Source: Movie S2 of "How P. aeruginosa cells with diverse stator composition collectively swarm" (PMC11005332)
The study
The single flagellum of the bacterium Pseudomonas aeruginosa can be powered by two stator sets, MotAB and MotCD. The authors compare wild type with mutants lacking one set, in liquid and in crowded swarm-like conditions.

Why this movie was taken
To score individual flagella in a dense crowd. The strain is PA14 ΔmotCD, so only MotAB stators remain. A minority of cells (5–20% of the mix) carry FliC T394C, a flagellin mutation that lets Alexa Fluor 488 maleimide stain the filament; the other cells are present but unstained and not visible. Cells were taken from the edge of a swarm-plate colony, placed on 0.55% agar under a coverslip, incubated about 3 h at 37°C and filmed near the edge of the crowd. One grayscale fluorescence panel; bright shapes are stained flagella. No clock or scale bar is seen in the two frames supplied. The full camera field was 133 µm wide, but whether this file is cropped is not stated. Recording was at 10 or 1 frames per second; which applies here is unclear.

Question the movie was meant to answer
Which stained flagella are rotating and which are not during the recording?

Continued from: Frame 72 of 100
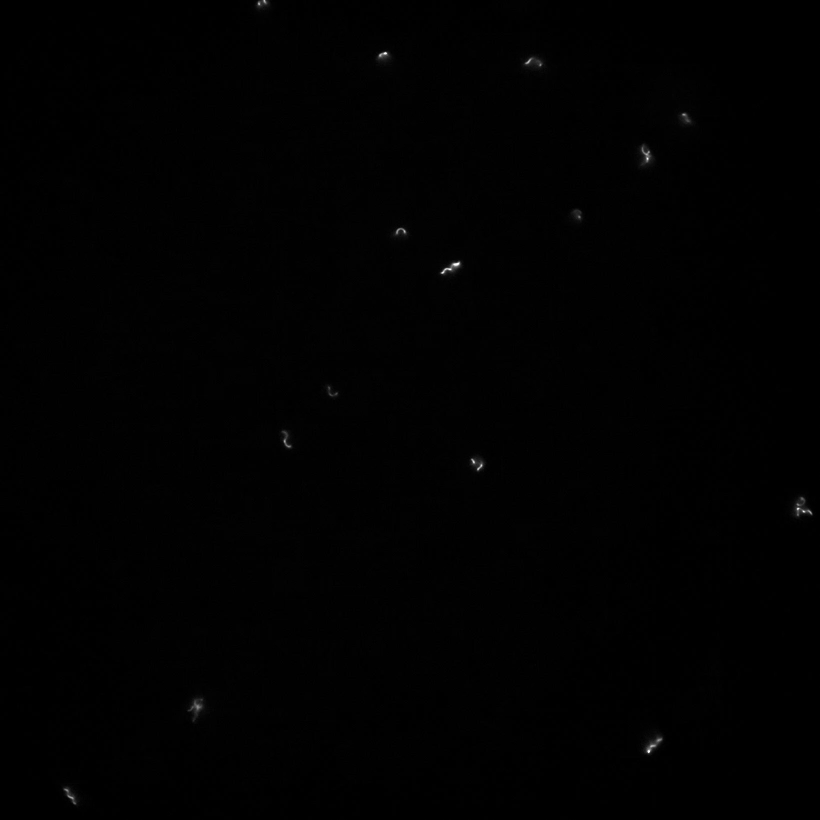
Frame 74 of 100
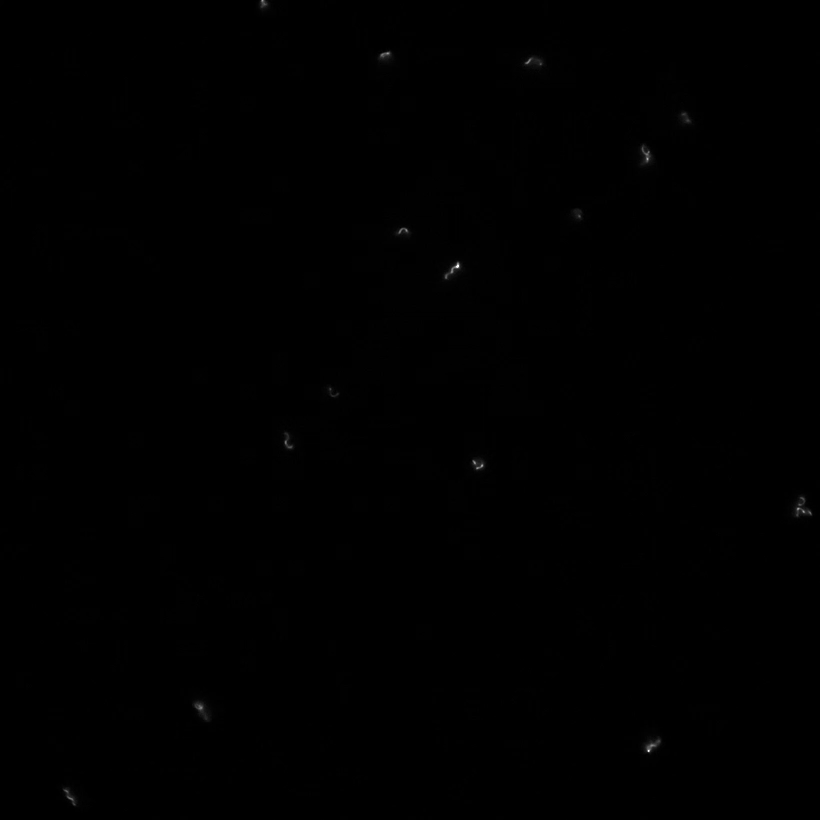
The lower-left ΔmotCD cell keeps changing faster than any labelled neighbour, so it remains the likeliest to have a working MotAB motor. Its many-armed haze collapses to a compact pair of rings or loops at 73, then becomes a bright head with a hazy tail slanting the other way at 74, all within about one filament length. A motor turning in bursts in a cell that cannot advance would do this. The compact shape at 73 also fits a single helix tipping toward end-on, so tumbling is not excluded.

The brightest central helix steepens over both steps while keeping a sharp wave, as expected if neighbours pivot its cell, with perhaps some roll. Below centre, the two segments draw together into a shallow cup by 74, consistent with a small tilt or partial turn.

Most others, including the left-central helix and the branched signal, nearly hold their shapes, consistent with stalled motors; the dimming at 74 is widespread and says nothing about rotation.

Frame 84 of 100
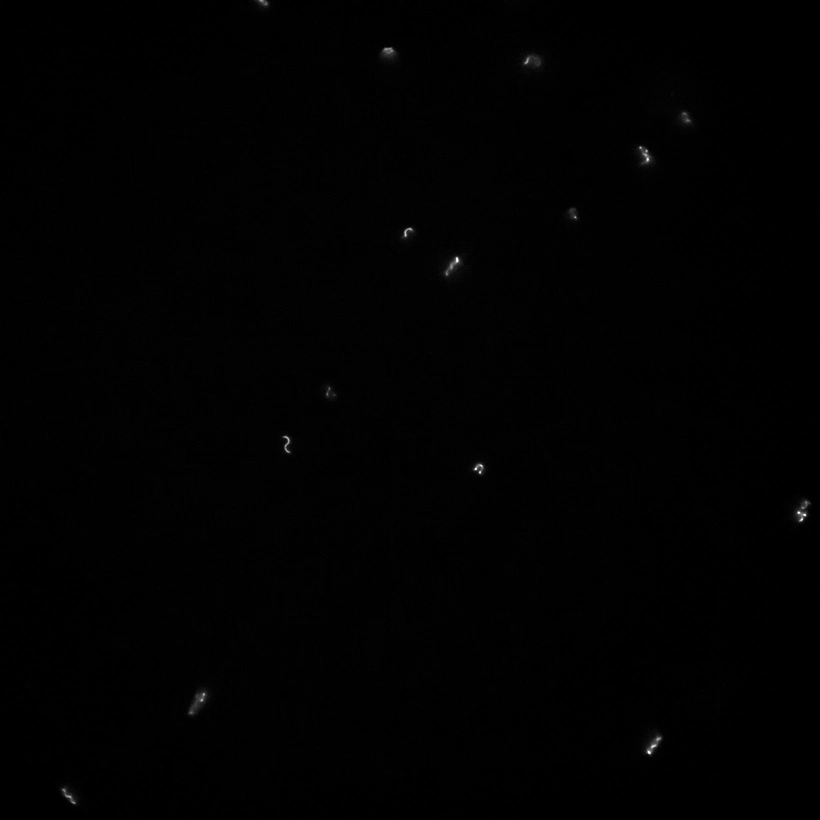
The lower-left ΔmotCD cell still outpaces its labelled neighbours, as a MotAB motor turning in bursts would. Its flagellum reverses slant by 76, becomes an upright zigzag at 79, blurs at 81, then forms a slanted hazy band at 84. It advances little, so tethered turning and tumbling both remain possible.

Slower changes affect other cells. Below centre, the shallow cup narrows to two spots by 79, then opens as an inverted arch at 84; the helix has probably tipped through a near end-on view, though a partial turn could add to this. The arc beside the brightest central helix closes toward a ring at 79–81, then opens into a hook by 84, which fits a helix tipping toward end-on and back, perhaps with some roll or slow motor rotation.

The branched signal at the right edge folds into a cluster of spots between 81 and 84, so it is no longer the steadiest non-rotating candidate. The bottom-left corner helix nearly holds its wave and is steadier here. The left-central helix keeps a smooth wave, consistent with a stalled motor.

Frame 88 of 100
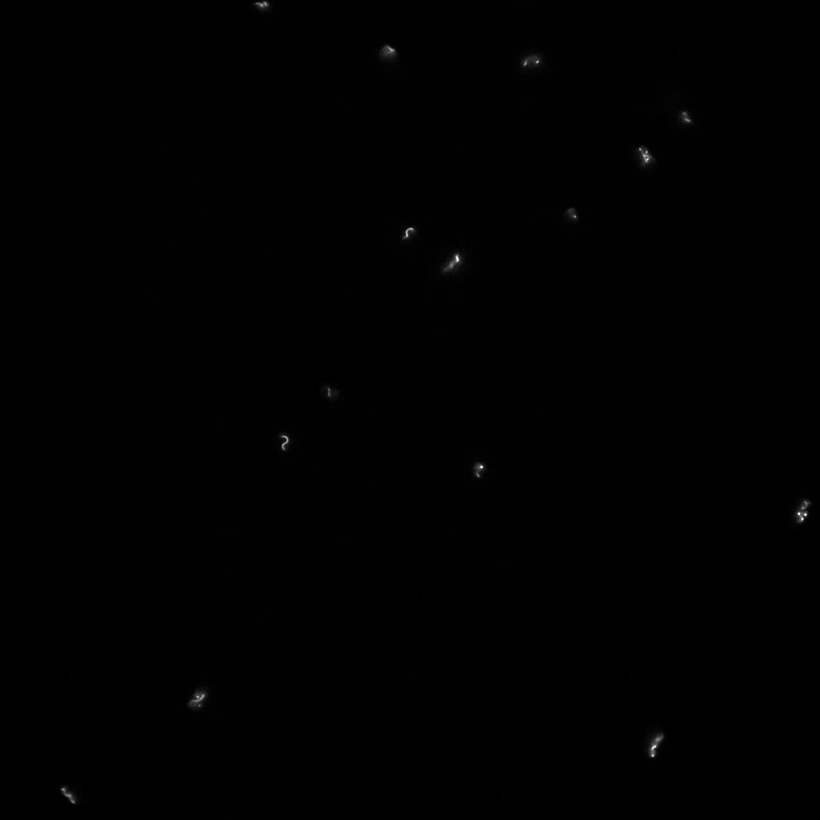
The lower-left ΔmotCD cell still behaves as if its MotAB motor works but cannot propel it. Its flagellum takes a new outline in every frame: the tail swings sideways from a brighter end at 85, arches at 86, crosses into a hazy X at 87, then gathers around one crisp curve at 88. The X resembles the many-armed blur at 72 and could be one filament caught in several positions during an exposure, though fast tumbling or a second overlapping filament would look similar.

Other changes are slower and more orderly. The left-central helix gradually shortens its lower bend while staying sharp, and the flagellum below centre goes from an arch to a bright spot with a dim tail. Tilt or body roll probably explains both, but slow motor turning could shift the wave too. The brightest central helix blurs at its lower end, probably by tipping out of focus. The bottom-left helix and the right-edge cluster nearly hold, consistent with stalled motors.

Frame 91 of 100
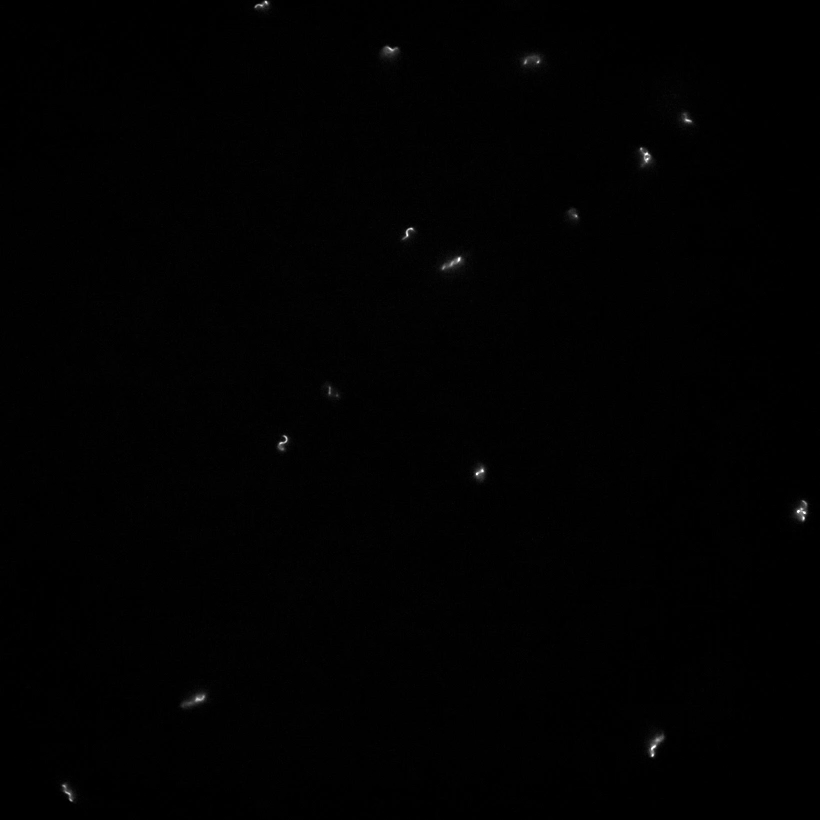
The lower-left ΔmotCD cell settles, which fits a MotAB motor that works in bursts, or a cell that has briefly stopped tumbling. After the crisp curve at 88, its flagellum stretches by 89 into a bright head with a hazy tail, then keeps that outline through 91. A freely spinning helix should blur along its length or change phase between frames, so any turning here is probably slow or intermittent.

The flagellum below centre is now the more changeable one. Its bright spot and dim tail become a spot and a slanted segment at 89, then two joined spots whose axis swings between 90 and 91. This suits a helix near end-on that is rolling or turning slowly; tilt alone could also do it.

The brightest central helix swings shallower and regains its lower wave, supporting the earlier idea that this end had tipped out of focus. The bottom-left corner helix steepens while keeping its wave, and the lower-right one nearly holds, as stalled filaments carried by their cells would.

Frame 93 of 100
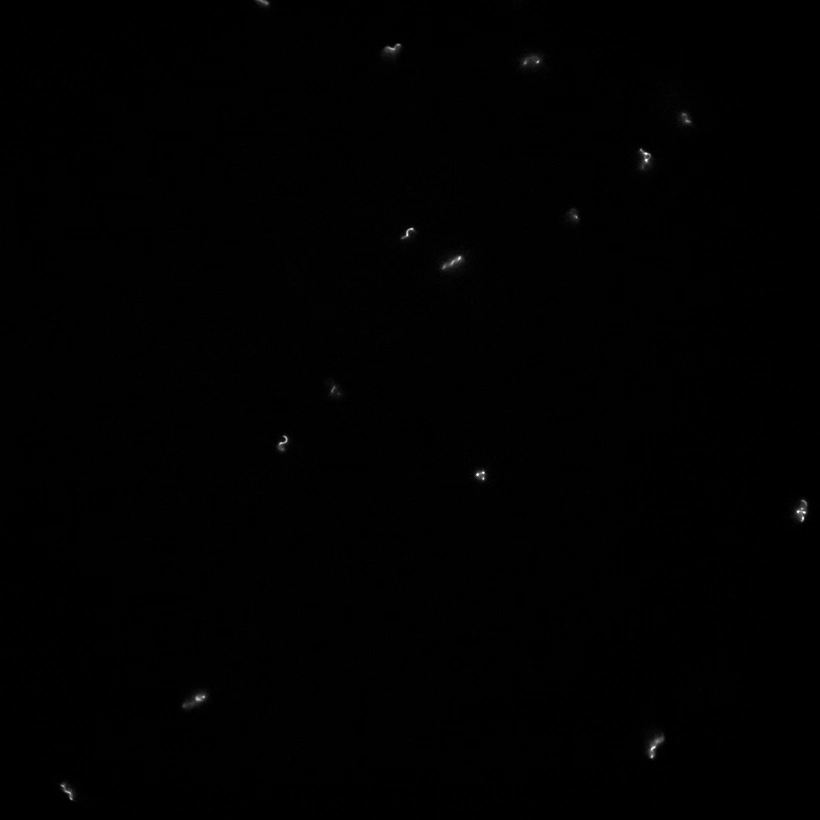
The flagellum below centre is still rolling or tipping in place, and the latest step points to tilt as at least part of the cause. Its two joined spots swing to a level axis at 92, continuing the turn seen at 90–91, then become a triangle of three spots at 93. Bright spots probably mark where the helix runs along the line of sight. Simple turning about a fixed end-on axis should rotate the pair, so the third spot suggests that the helix also changed tilt; slow motor rotation may still contribute.

The lower-left ΔmotCD cell stays quiet: its flagellum keeps the bright head and hazy tail, with the head only rounding slightly, extending the pause after its earlier bursts of change.

The upper-left filament's V opens into a slanted wave, while the one at the top edge slips partly out of view, so its waveform can no longer be judged. The left-central, brightest central and lower-right helices nearly hold, as stalled MotAB motors would.

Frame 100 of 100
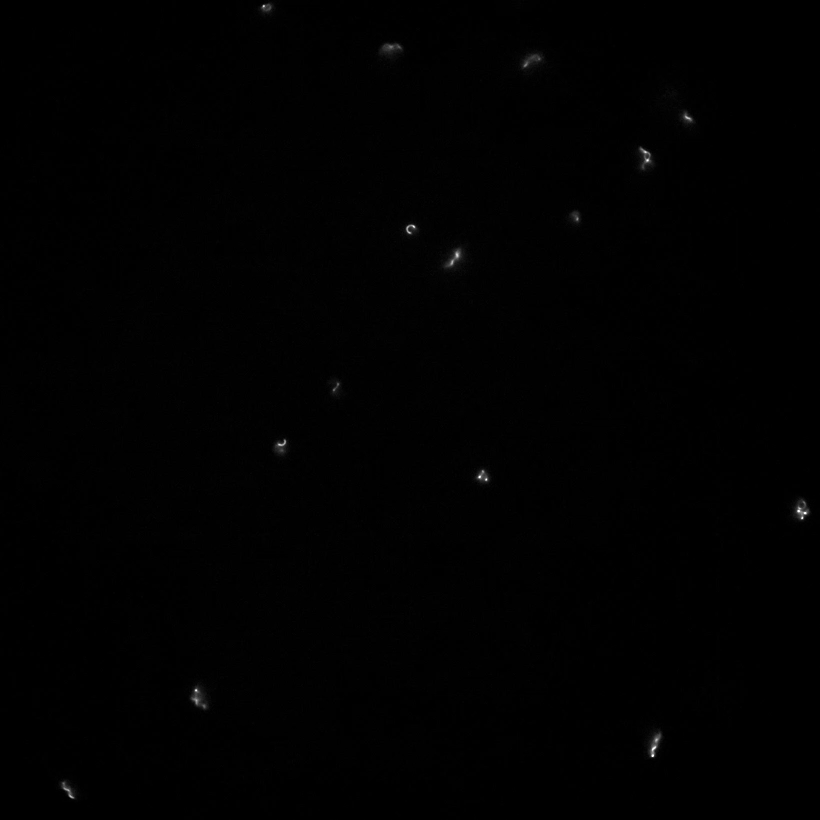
The crowd keeps tipping these ΔmotCD cells to the end, while the lower-left cell ends its pause, as a MotAB motor working in bursts might. Its flagellum steepens at 94, slants back at 95, and by 97 is a hazy branched shape leaning the other way that then nearly holds. Tumbling remains possible, and the cell still goes nowhere. The top-edge flagellum also comes back into view, as a wave at 96–97 and a hazy ring from 99, so it is changing orientation whether or not its motor turns.

The helix beside the brightest central one turns from a hook into an open ring by 97 and keeps its gap in much the same place through 100. It has probably tipped end-on again, and the steady gap argues against continuous turning, unless rotation happens to match the frame interval. The brightest central helix steepens, and the left-central one loses its lower bend to haze, both consistent with tilt. The three spots below centre spread slightly by 95, then hold.

The lower-right and bottom-left waves nearly hold, as stalled motors would. No flagellum shows unambiguous sustained rotation, but tilt and uncertain frame timing limit that score.

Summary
Each *P. aeruginosa* cell pushes or pulls itself with one helical flagellum, turned by a motor whose stators convert ion flow into torque. These ΔmotCD cells have only MotAB, here in a dense crowd on agar. The 100 frames span about 10 or 100 s, depending on the recording rate.

No labelled cell swam steadily. Most flagella changed little from frame to frame, keeping a wave while tilting, pivoting and drifting, probably moved by unseen neighbours. Two were exceptions. The lower-left cell crept about two filament lengths, mostly before frame 46, while its flagellum reshaped in most frames, with holds at 14–16, 29–32, 49–50, 58–60, 63–65, 89–93 and 97–100. It blurred into many arms at 72 and formed a hazy X at 87. The top-edge flagellum came fully into view at 53 and reshaped as fast until 66. The flagellum below centre went hazy at 24 but kept its two segments as broadened lobes, regained focus from one end between 44 and 68, and later became a cluster of spots, so it was probably out of focus rather than spinning. By the end, several helices had probably tipped toward end-on.

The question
The movie answers this partly. The lower-left and top-edge flagella are the only strong rotating candidates, probably turning in bursts, although tumbling, or overlapping filaments at lower left, could look similar; the top-edge one can be judged well only at 53–66. The lower-right and brightest central flagella mostly keep their waves while being carried, so I score them as probably not rotating. The bottom-left corner helix joins them from about 58; before that its wave shifts more often. The left-central helix is also probably stalled, but rolls or tilts more. The flagellum below centre, the ring-shaped ones and the branched signals remain unscored, but none reshapes fast for long. In companion movies of the same assay, most ΔmotAB flagella and about half of the wild-type ones change shape faster than these, which fits weaker MotAB rotation in a crowd if frame rates match. Tilt, defocus and invisible bodies hide slow turning, and sampled frames could miss rotation that matches the frame interval.

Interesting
1. Two flagella alternate between rapid reshaping and pauses while most others look stalled. In tethered ΔmotCD cells, MotAB stators leave the motor stepwise as load rises (PMC11633141), so these motors may differ in stator occupancy, or these cells may simply have more room. Confidence is moderate that they differ, low on the cause. Test: film faster with stained bodies and fluorescent MotB.

2. The brightest central cell and the left-central cell drift in opposite directions by one to two filament lengths over the movie. The crowd may rearrange locally, driven by active unlabelled cells or by fluid flow. Confidence is high in the drift, low on the cause. Test: track all bodies, and compare with a strain lacking both stator sets.

3. The filament beside the brightest central one forms an open ring at 46, a hook at 84 and a ring again at 100. This is probably an end-on view, but a coiled form or a flagellum wrapped around its body, known in *P. putida* and reported in *P. aeruginosa* (PMC9765564), is possible. Confidence is low. Test: two-colour, three-dimensional imaging of filament and body.

